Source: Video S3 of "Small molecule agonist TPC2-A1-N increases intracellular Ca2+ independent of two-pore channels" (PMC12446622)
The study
The authors apply TPC2-A1-N, described earlier as an activator of the endo-lysosomal two-pore channel TPC2, to cultured cells with or without two-pore channels (TPC1 and TPC2), and measure calcium and sodium inside the cells.

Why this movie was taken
It is one of the live recordings of calcium inside the endoplasmic reticulum (ER). A mouse embryonic fibroblast transiently expresses ER-GCaMP6-210 (white), a sensor inside the ER that is brighter when ER calcium is higher. The file does not say whether the cell is wild type or TPC1/2 double knockout. Airyscan confocal imaging, one frame every 30 s, in buffer with 2 mM calcium. Stated protocol for the series: untreated 0-2 min, 0.2% DMSO from 2:30, 20 µM TPC2-A1-N from 5:00, 2.5 µM ionomycin (a calcium ionophore) from 10:00. Labels name the treatment; that the compound here is TPC2-A1-N is inferred. Clock in min:s, 0:00 to 14:00. Scale bar 5 µm.

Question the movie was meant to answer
Does the ER calcium signal change under each treatment, and if so when, where and how?

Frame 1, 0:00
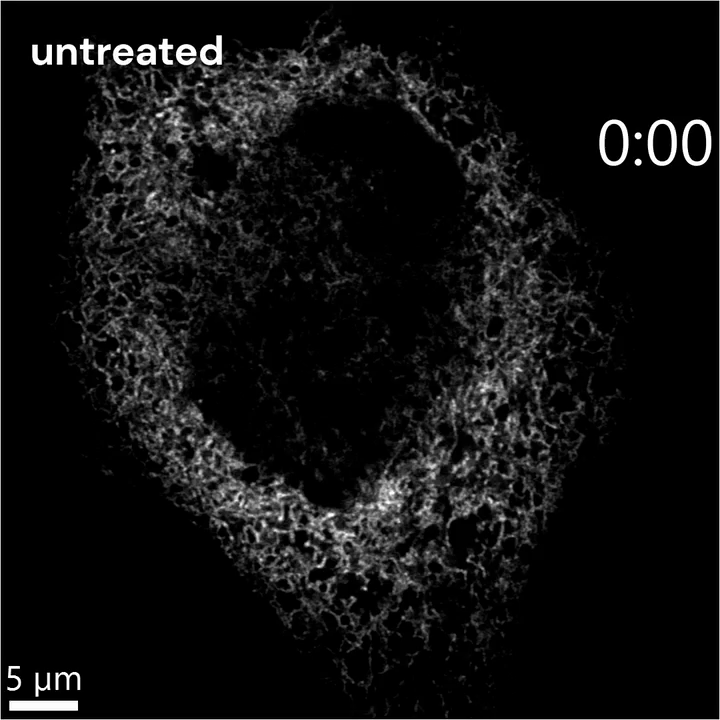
This fibroblast's ER holds calcium at rest and is the store the experiment will test. In cells generally, SERCA pumps load the ER lumen to hundreds of micromolar against a steady leak, IP3 receptors release calcium on demand, and store-operated entry across the plasma membrane helps refill it. TPC1 and TPC2 sit on endosomes and lysosomes, not the ER, so an ER response to the compound could come from organelle crosstalk or from an action that bypasses these channels. This cell's genotype is not given, so this recording alone cannot separate the two. DMSO controls for the solvent, and ionomycin, which carries calcium across membranes, should show what a drained store looks like.

Untreated, the ER is an intact network: tubules joined into fine polygons toward the cell edge, and a denser weave around the dark central region, which probably contains the nucleus with sparse ER above or below it. Rounded gaps in the mesh are probably other organelles, unlabelled here. ER-GCaMP6-210 signal throughout the network fits a calcium-containing lumen, but the brighter perinuclear ER may simply pack more membrane and sensor into each spot. One frame sets the baseline; only change over time will report calcium.

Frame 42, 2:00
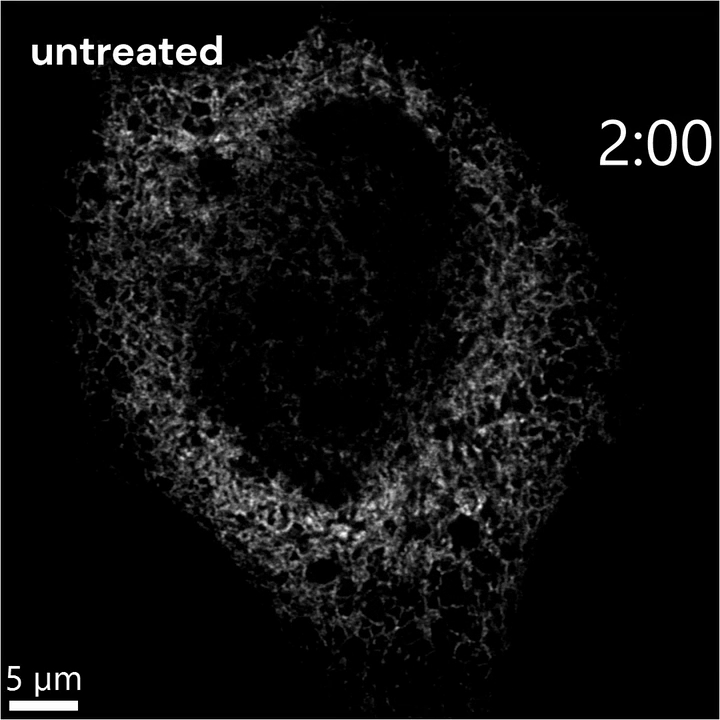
The ER keeps its calcium store without any abrupt loss over these two untreated minutes, while continually rebuilding its network. ER-GCaMP6-210 still marks connected tubules from the nuclear region to the cell edge, with no patch or wave of release. At 30 s sampling, though, brief release and refilling could be missed. The signal drifts slightly lower across most of the cell, most noticeably in the dense perinuclear ER. With no stimulus, bleaching or a small focus shift is as plausible as slow calcium leak, so later treatments must exceed this drift to count as responses.

Individual polygons open, close and change shape between frames, and gaps in the mesh shift or enlarge, as around the probable organelles below the nuclear region. In other cells, motors pull ER tubules along microtubules and atlastin fuses their junctions; the same machinery probably works here. Local brightness can therefore change simply because ER membrane moves, making the network-wide signal the safer measure of calcium.

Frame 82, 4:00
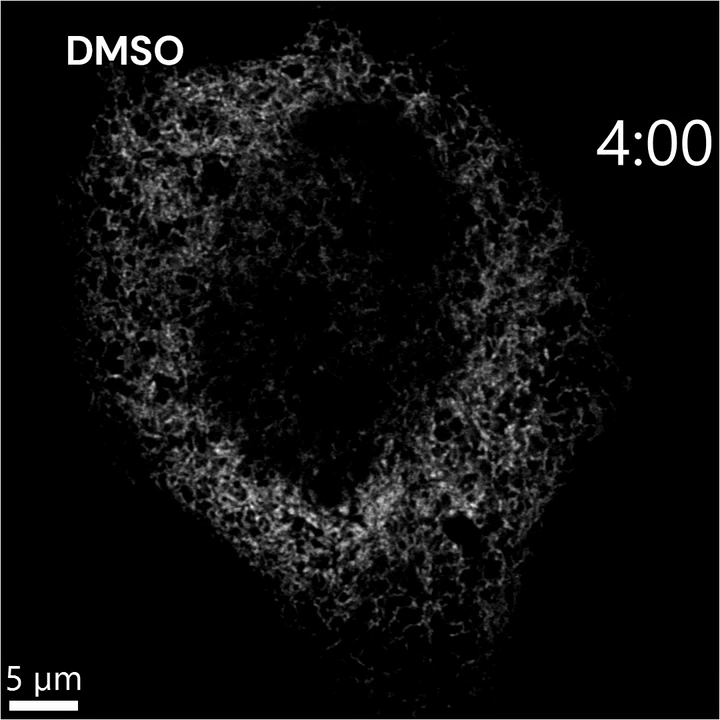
The ER keeps most of its calcium through the first 90 s of DMSO, so neither the solvent nor the disturbance of adding it visibly opens a release pathway. ER-GCaMP6-210 does not step down at 2:30; it rises by about 16%, almost to its starting level, then slides to about 80% of that level by 4:00. No dark front spreads. The brief rise could be a small gain in ER calcium, but a slight refocusing as DMSO is added is at least as likely. The renewed decline runs close to the untreated drift, so bleaching or focus remains as good an explanation as leak. SERCA uptake is probably still balancing leak, though brief release between frames could escape notice.

The ER goes on remodelling. Below the nuclear region, one of two large rounded gaps fills with mesh by 3:00, while its neighbour persists and becomes more elongated; nearby, ER tubules now outline another cluster of small round gaps. The organelles probably occupying these spaces may have moved, changed shape or left the focal plane. The brightest perinuclear spots also disperse, which membrane rearrangement explains without local calcium loss.

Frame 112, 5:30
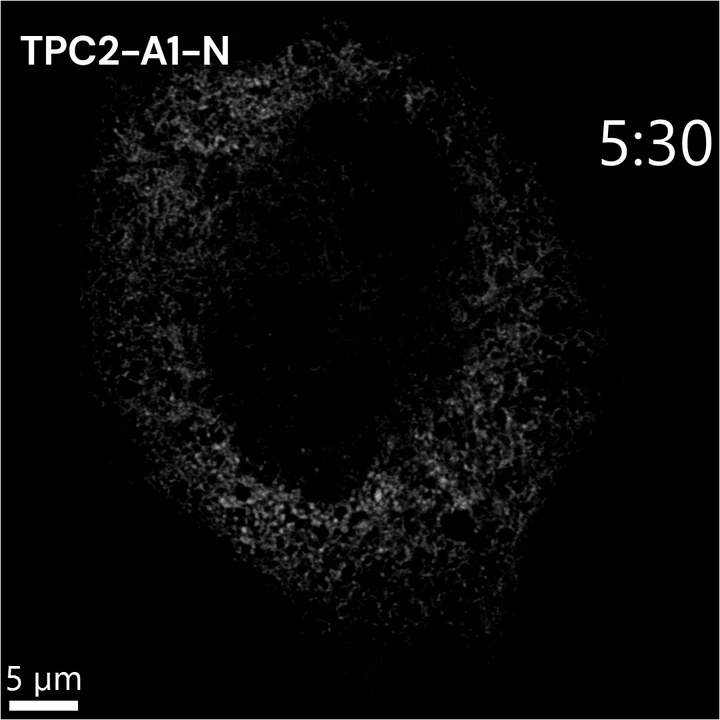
The ER probably begins losing calcium within 30 s of meeting TPC2-A1-N. From 4:00 to 5:00 ER-GCaMP6-210 slips from about 80% to 62% of its starting level, already faster than the untreated drift. Between 5:00 and 5:30 it then drops to 38%, a far larger step than any before. The perinuclear weave and the peripheral tubules fade together, with no visible wave, although a fast one could pass between frames. The signal that remains suggests partial loss so far.

Efflux now probably exceeds SERCA uptake. The compound could be making ER membranes leaky, inhibiting SERCA, or opening TPCs whose local calcium recruits IP3 receptors; this frame cannot choose between them. A focus shift on addition could contribute, especially where the thin ER over the nuclear region nearly vanishes, so the dimming must persist to be convincing.

Some ER beside the nuclear region is already gathering into small rounded spots, faintly at 5:00 and more clearly by 5:30. Elsewhere the mesh looks more broken, but thin tubules falling below detection could explain that without true fragmentation. The large elongated gap below the nuclear region has rounded up, a change already visible by 5:00.

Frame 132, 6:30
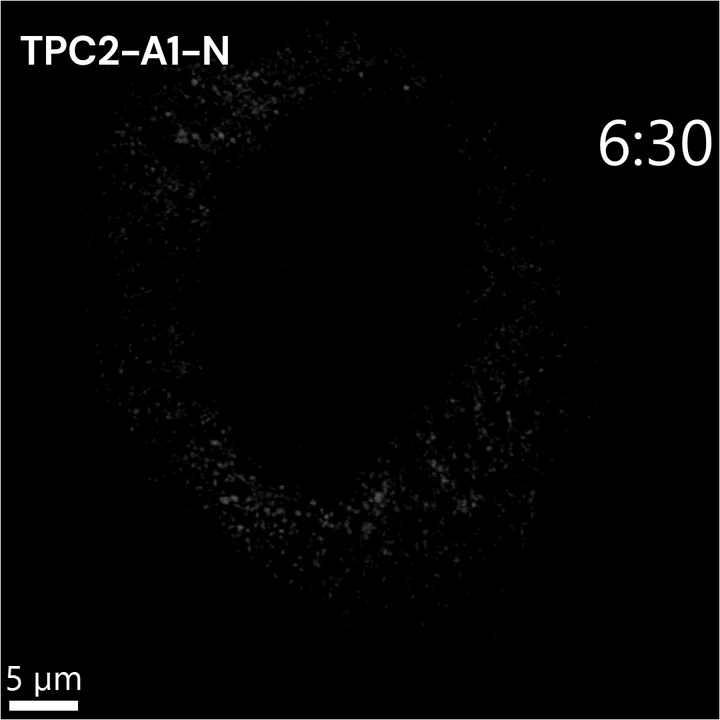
The ER goes on losing calcium and refills nowhere visibly, so this is sustained depletion, not a brief release. ER-GCaMP6-210 falls to about 20% of its starting level at 6:00 and 6% by 6:30, in perinuclear and peripheral ER alike. Persistent dimming, with the same perinuclear clumps still recognizable, makes a focus shift on addition a poor explanation. SERCA and store-operated entry, if active with 2 mM calcium outside, are not keeping pace. Both a leak and SERCA block fit; ER acidification could also dim a GCaMP sensor.

The remaining signal changes from a linked mesh into separate, often rounded spots: the rounding seen near the nucleus at 5:30 spreads at 6:00 and is widespread by 6:30. Thin tubules fading out would leave their thicker junctions as dots, but the spots are rounder than even dimming of the earlier mesh would leave them. The ER is therefore probably changing shape, by local swelling, breakage or both. In neurons, calcium influx breaks the ER into vesicles (PMC2668765), and high cytosolic calcium might do so here. A calcium-independent ER marker would decide.

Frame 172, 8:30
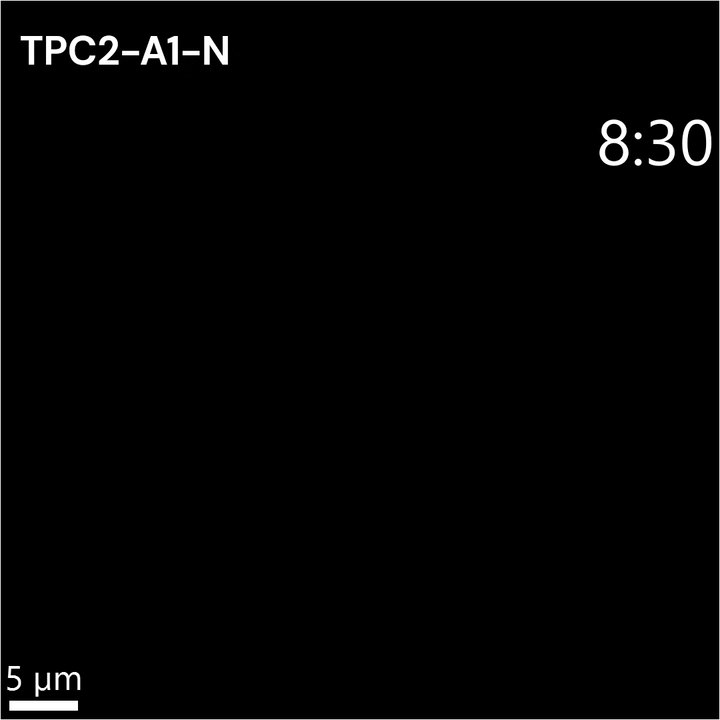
The ER has probably lost so much calcium that ER-GCaMP6-210 no longer reports it: within about three minutes of adding TPC2-A1-N, the store reads as empty, with no recovery by 8:30. At 7:00 only scattered spots remain, about 1% of the starting signal and mostly in the dense ER around the nuclear region. A few specks persist there at 7:30, and virtually nothing by 8:00. The perinuclear ER probably outlasts the periphery because it holds more sensor, not because it releases calcium later.

Dark does not mean zero calcium. This low-affinity sensor, half-saturated near 210 µM (PMC7438849), is dim well below that level, and the display may hide a faint remainder. Falling ER calcium should activate STIM1 and store-operated entry, yet no refilling appears. That fits continuing leak, blocked SERCA, failed entry or a combination: in HEK-293 cells the same compound emptied the ER within 4 min and suppressed store-operated entry (PMC13462750). A decline over minutes suits either leak or SERCA block.

Acidification, sensor escaping a damaged ER, or the cell leaving focus could deepen the loss. Whether the ER fragmented can no longer be judged, and ionomycin now has little visible signal left to remove.

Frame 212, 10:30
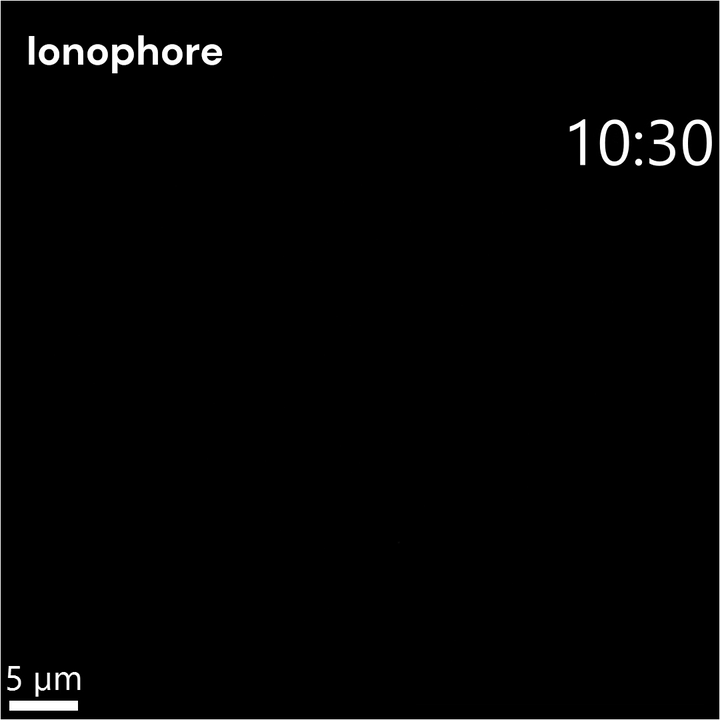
The ER store stays unreadably low through the rest of the TPC2-A1-N treatment, and ionomycin changes nothing visible by 10:30. ER-GCaMP6-210 shows no recovery from 8:30 to 10:00, so the loss has now lasted at least two minutes after the last signal vanished. This argues further against a brief IP3-receptor release, after which SERCA would normally begin to refill the store.

The missing drop with ionomycin fits a store already emptied by the compound, but it cannot prove it: a sensor already below the display's floor cannot report further loss. A barely detectable speck at 10:30 is too faint to count as ER calcium returning.

The coming minutes could be more telling. Ionomycin also carries calcium in from the 2 mM outside, so if enough reaches the ER to make the sensor brighten again, ER and sensor would be shown to have survived. Continued darkness would leave depletion, acidification, sensor loss and lost focus unresolved.

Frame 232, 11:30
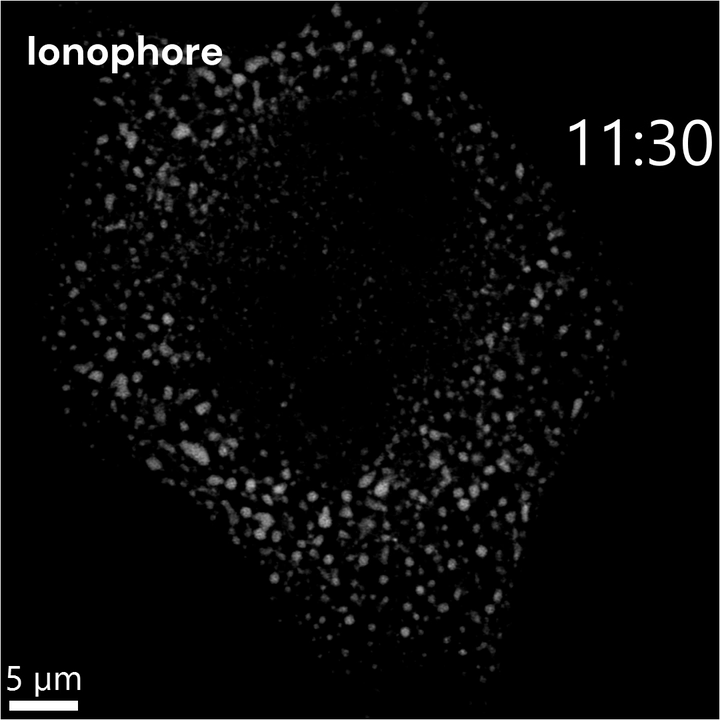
The ER refills with calcium, probably from outside the cell. Between 11:00 and 11:30, over a minute after ionomycin, ER-GCaMP6-210 reappears across the cell with no wave resolved. Ionomycin may first raise cytosolic calcium as pumps and buffers resist, then let enough into the lumen to reach this low-affinity sensor's range. Much of the sensor therefore survived inside ER-derived compartments, weakening sensor loss as the cause of darkness and supporting depletion by TPC2-A1-N. Acidification stays possible because ionomycin swaps calcium for protons and could also relieve quenching; refocusing could exaggerate the jump.

The returning ER is mostly separate round or oval bodies, larger toward the periphery and finer near the nuclear region, instead of linked polygons. This strengthens the case for fragmentation, which the 6:30 spots suggest began before ionomycin; high cytosolic calcium may have driven or completed it. Unseen thin connections remain possible, and brightness differences may reflect fragment size or uneven refilling.

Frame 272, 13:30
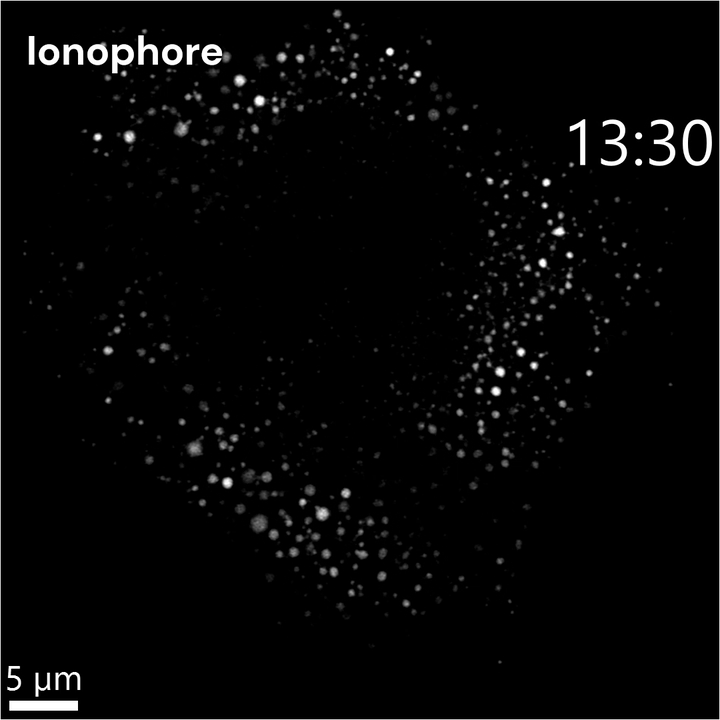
The ER finishes breaking into separate vesicles, which stop behaving as one calcium store. Refilling continues to about 12:00, when ER-GCaMP6-210 peaks across most of the cell at about half its starting level. Irregular bodies become spheres by 12:30, including a large bean-shaped one below the nuclear region. Rounding up suggests membrane that has lost its tubular shaping and microtubule tension, probably through sustained high cytosolic calcium. Vesicles do not visibly swell as they round; their typical diameter shrinks slightly, from about 0.5 µm at 12:00 to 0.4 µm at 13:00.

The vesicles already diverge by 12:30, when about a quarter brighten clearly and about as many dim. By 13:00 more dim or vanish, while others still brighten beside them. A continuous lumen should even out both calcium and sensor, so this is the strongest evidence yet for true fragmentation. Each vesicle's brightness probably reflects its own balance of calcium entry, leak and sensor content; those that disappear may have emptied or burst. By 13:30 the loss becomes regional: neighbours fade together and whole stretches of the periphery go dark, least so below the nuclear region. The injured cell lifting or changing thickness could carry those regions out of focus and explain part of the loss.

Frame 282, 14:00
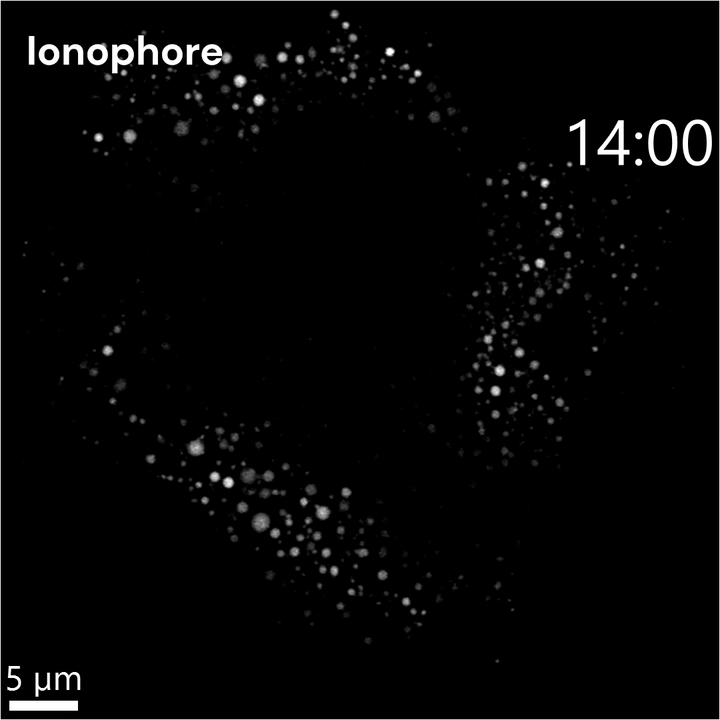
The fragmented ER keeps losing calcium signal, region by region more than vesicle by vesicle. The fine vesicles over the nuclear region fade almost completely and most of those to its right dim, while those below it hold nearly steady on average, some brightening slightly. Neighbours tend to fade together and vesicle size hardly predicts survival, which suggests local differences in calcium balance or focus more than early bursting of small vesicles. Vesicles barely move, so motor-driven ER remodelling has probably stopped, and they do not spread apart as they would if the cell were swelling sideways. One bright, irregular body right of the nuclear region becomes rounder and dimmer, which fits dilution of sensor and calcium, or fusion of neighbours. The cell lifting or thickening could also carry this layer out of focus.

Over the whole recording, DMSO caused no lasting response beyond a brief small rise and the continuing drift. TPC2-A1-N was followed within 30 s by a sustained, cell-wide fall, and ionomycin by delayed, transient refilling of separate vesicles. That supports ER depletion by the compound, but without the genotype it cannot show whether TPCs are needed.

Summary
This fibroblast's ER normally stores calcium by balancing SERCA uptake against leak. ER-GCaMP6-210 reports the calcium inside it. From 0:00 to 4:30, untreated and then in DMSO, the ER stays a connected, constantly remodelling network. Its signal drifts to 84% of the start by 2:00, rises briefly to 98% as DMSO is added, then drifts to 72%. It reads 62% at 5:00 as TPC2-A1-N is added, then falls across the whole cell to 38% by 5:30. ER near the nucleus begins rounding into spots at about the same time; by 6:30 spots replace the network, and by 8:00 almost nothing is visible. No recovery follows before ionomycin, so loss probably outpaces SERCA and store-operated refilling.

Ionomycin at 10:00 causes no immediate change. By 11:30 signal returns in separate round or oval bodies, probably as calcium enters from outside, and peaks near 12:00 at about half the starting level. The bodies become spheres by 12:30, when some already brighten while others fade, so they no longer behave as one store. From 13:30 whole regions fade together. By 14:00 bright vesicles survive mainly in peripheral patches, although lost focus may hide others.

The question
The movie answers this partly: the signal changes are clear, their cause is not. DMSO produces no lasting response (2:30-4:30), only a brief rise of about 16%, possibly refocusing, and drift like that in the other ER recordings of this study. TPC2-A1-N is followed by a sustained fall in perinuclear and peripheral ER alike, unmistakable by 5:30 and reaching the display floor by 8:00. The other three ER recordings also fall and fail to recover under the compound, two of them more slowly. Ionomycin brings no visible drop (10:00-11:00), because the signal is already at that floor, then a delayed, cell-wide return (11:30-12:00) and uneven loss (12:30-14:00). The return shows that much sensor survived, favouring depletion, but acidification and focus remain possible contributors. One cell of unstated genotype cannot show whether TPC1 or TPC2 is needed.

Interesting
First, the ER seems to change shape before ionomycin: linked tubules begin rounding near the nucleus by 5:30 and become separate spots by 6:30, rounder than even dimming would leave them. High cytosolic calcium or direct membrane damage could cause this. I am fairly sure of the rounding, less sure the lumen is broken. One other cell of this study also returns as vesicles, but two, dimming more slowly, return as largely linked networks, so neither depletion nor ionomycin always vesiculates the ER. A calcium-independent ER marker, photobleaching recovery across the network, and cytosolic calcium buffering with BAPTA would test it.

Second, the store never visibly refills during about five minutes of compound, despite 2 mM calcium outside. This suggests continuing leak, SERCA block or failed store-operated entry, which TPC2-A1-N suppresses in HEK-293 cells (PMC13462750). The lack of recovery is clear, though refilling below the sensor's range would be missed; the mechanism is a guess. SERCA activity assays, compound washout, STIM1 imaging and comparison with thapsigargin would help, alongside a pH sensor in the ER.

Third, neighbouring vesicles diverge from 12:30, suggesting separate lumens with different leak, sensor content or survival, before regional fading takes over at 13:30. I am fairly sure they are separate, less sure why they differ. Z-stacks with a ratiometric calcium sensor and a luminal marker would distinguish emptying, rupture and movement out of focus.

